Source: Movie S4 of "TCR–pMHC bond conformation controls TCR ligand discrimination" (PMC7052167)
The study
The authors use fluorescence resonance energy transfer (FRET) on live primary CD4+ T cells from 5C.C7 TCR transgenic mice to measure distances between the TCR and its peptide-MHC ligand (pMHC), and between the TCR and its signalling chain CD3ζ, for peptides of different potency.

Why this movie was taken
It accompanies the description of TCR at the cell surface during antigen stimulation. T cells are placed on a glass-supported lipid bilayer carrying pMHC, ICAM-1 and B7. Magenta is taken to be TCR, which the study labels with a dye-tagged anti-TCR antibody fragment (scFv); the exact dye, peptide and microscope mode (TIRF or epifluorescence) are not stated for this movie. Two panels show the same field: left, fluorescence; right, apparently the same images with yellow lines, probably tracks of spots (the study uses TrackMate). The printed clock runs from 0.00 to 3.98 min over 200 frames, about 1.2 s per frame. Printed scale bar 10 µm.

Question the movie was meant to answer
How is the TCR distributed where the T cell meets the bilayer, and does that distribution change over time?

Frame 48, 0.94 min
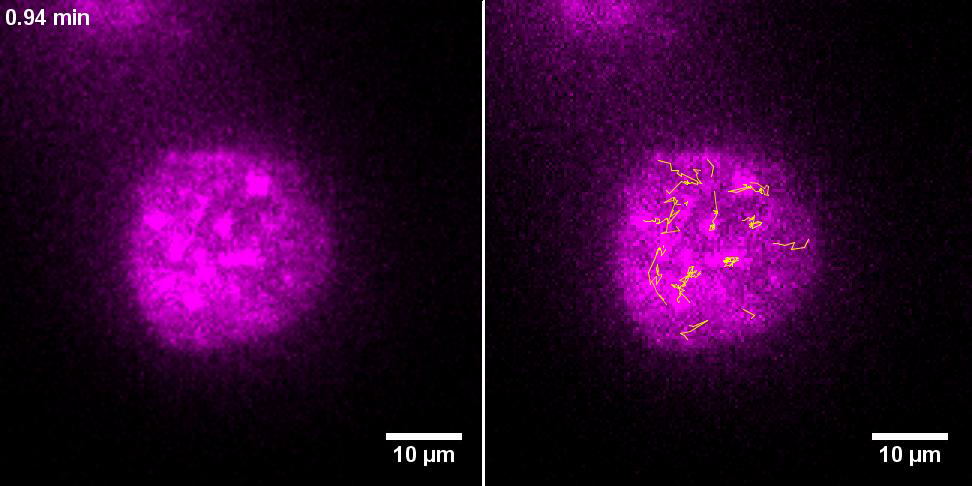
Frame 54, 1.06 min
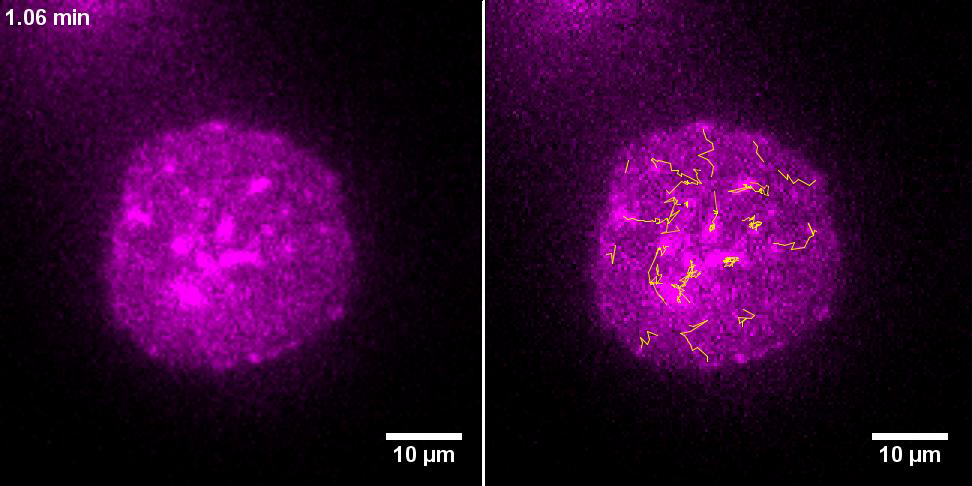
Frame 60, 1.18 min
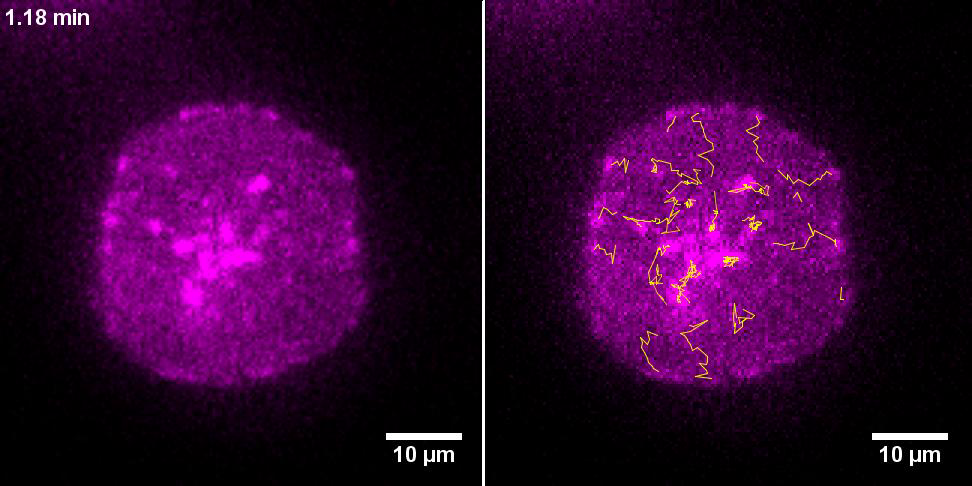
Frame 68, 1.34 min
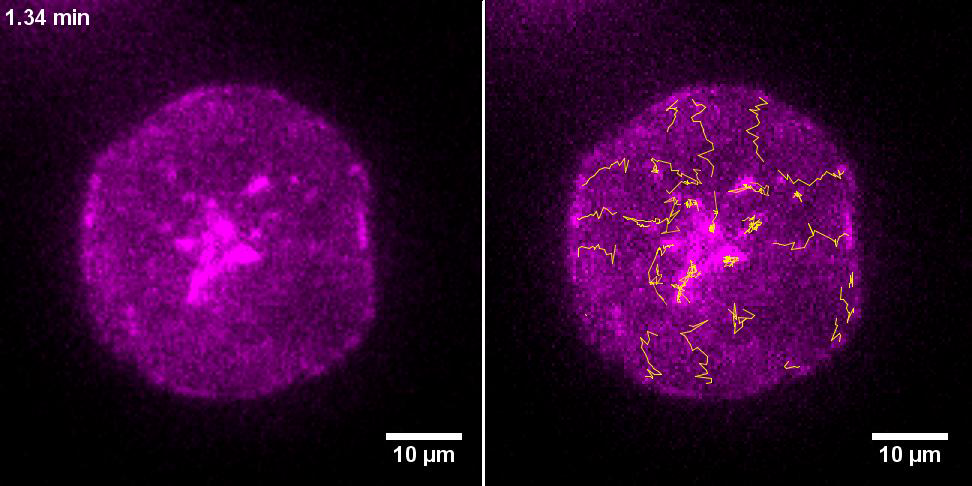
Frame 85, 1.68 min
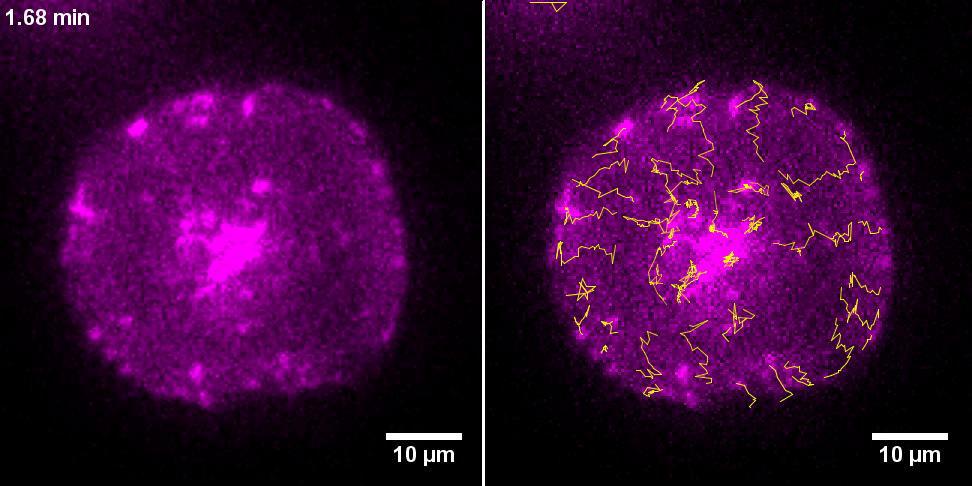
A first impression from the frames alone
Individual TCR foci ride outward with the edge, then reverse and travel inward while the edge still advances. Frames: a flank patch moves outward with the rim, splits at about 1.08 min, and one compact focus reverses and later joins the central fringe (about 1.6 min). A second leaves the opposite flank at about 1.38 min and goes about 3 printed-µm inward while the edge gains a similar distance. Known: inward TCR movement is attributed to retrograde actin flow, with general inward movement reported after maximal spreading. Inference: the reversal could mark when a cluster engages the actin flow, a per-cluster clutch event rather than a whole-cell switch.

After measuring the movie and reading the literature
Receptor patches drop inward off an advancing edge
In one T cell that is still spreading, a few bright patches of antigen receptor ride outward just inside the moving edge, and then all or part of a patch falls behind and travels inward while the edge keeps advancing.

When a T cell meets an antigen-bearing bilayer, its receptors gather into clusters that travel to the centre. A review says this starts after maximum spreading. Do single clusters here ride out with the edge and then turn back while it still advances?

A few do, in one cell. On the right flank a bright focus moves out with the rim until about frame 70 and then goes 3.5 printed µm inward by frame 90, while the edge gains 4.9. On the left flank a patch moves outward, then divides at frame 54/55. Its outer piece stays with the rim; its inner piece, which had itself hardly moved outward, goes inward. So the left event is a patch parting in two, not one focus reversing, and the right one also leaves a faint arm at the rim. It is uncommon: of 62 rim tracks, 3 fell well behind an advancing edge, 2 of which moved inward. In 2 of 5 tracks that go out and then in, the edge retracts. The printed scale is doubtful.

Why do they turn? Actin, signalling proteins and peptide dose were not imaged, so the cause is untested. What can be seen is that direction follows place. With the edge advancing, 60 of 61 tracks within 2 printed µm go outward and 12 of 14 farther in go inward. A fairer test, by place at birth, is weaker: 39 of 44 rim-born foci go out, but only 5 of 9 inner-born foci go in. Most reversals also start within 1.5 µm of the edge, which the simple zone picture does not predict. Neighbours at equal depth mostly move alike (411 of 439 pairs, not independent), which speaks against separate clutch events without excluding them. Two flow zones is my best reading, at about 65%.

The CD3ζ movie shows similar out-then-in bands, too coarse to compare with the edge.

The source paper, in the passages read, says only that clusters form and move to the centre; Figs 1, 3 and 4 do not plot edge position, and the supplements were unavailable. The nearest known case is Fc receptor clusters that ride the macrophage edge, disengage and go retrograde. What is left is TCR, timing before spreading ends, and the parting patches: a new case of a known kind.

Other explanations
(a) Per-cluster clutch event (the first reader), about 20%. For: different times; reversals begin close to the edge; 28 of 439 neighbour pairs move oppositely. Against: 411 of 439 move alike; no molecular data; size and brightness not testable because of saturation.
(b) Anterograde actin waves as in PMC12936205, about 5%. For: outward TCR motion in primary T cells. Against: there it begins anywhere; here it is confined to the rim in nearly all tracks.
(c) Edge retraction carries clusters in: true for some turns (f84, edge -0.16; two of five; edge nearly stalled at f78 and f82), excluded for f54 (+0.44) and f71 (+0.25).
(d) Joining of different spots, or a rim fold that is bright only optically, about 10%. The left event has weak before/after identity; the right one passes through a streak. The inward arms are compact and real.
(e) Drift or focus: rejected for the turns, since opposite flanks both go inward.

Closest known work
Nearest: PMC4789268 (opened). FcγR-IgG clusters on a bilayer move with the macrophage leading edge, then disengage and go retrograde, with outward/inward coloured tracks and a drawn actin mechanism, 'reminiscent of TCR and BCR clusters'. Differs: other cell and receptor; its conclusion puts departure at maximal extension. Left as new: TCR, a local edge still advancing, and patches that part in two.
PMC12936205 (opened): about 40% of motile TCR clusters in primary T cells move outward with actin waves, and its model lets clusters switch direction; not tied to the rim.
PMC4923147 (opened): review, TCR clusters move inward after maximum spreading.
PMC6156151 (opened): actin zones of the T cell synapse.
PMC6591008 (opened): BCR clusters form on protrusions, then move with retrograde actin.
PMC2535565 (abstract only): lamellipodium/lamellum boundary.
Varma 2006 could not be opened; Campi 2005 was not found, so earlier TCR reports may exist.

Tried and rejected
Drift. Printed-track linking error as a general cause. Edge retraction as the only cause (f54, f71). Global-threshold edge, spoiled by the neighbouring cell, replaced by a per-ray edge that locks onto inner foci at late frames, so the a check 'reversal' at f109 is discarded. Two automatic reversal criteria disagree on edge motion at f80-82 (324 deg: +1.3 over the next ten frames in a check, 0.03 printed µm/s at the turn), so f82 is not counted as a sure case. Size or brightness at reversal: not testable, saturated.

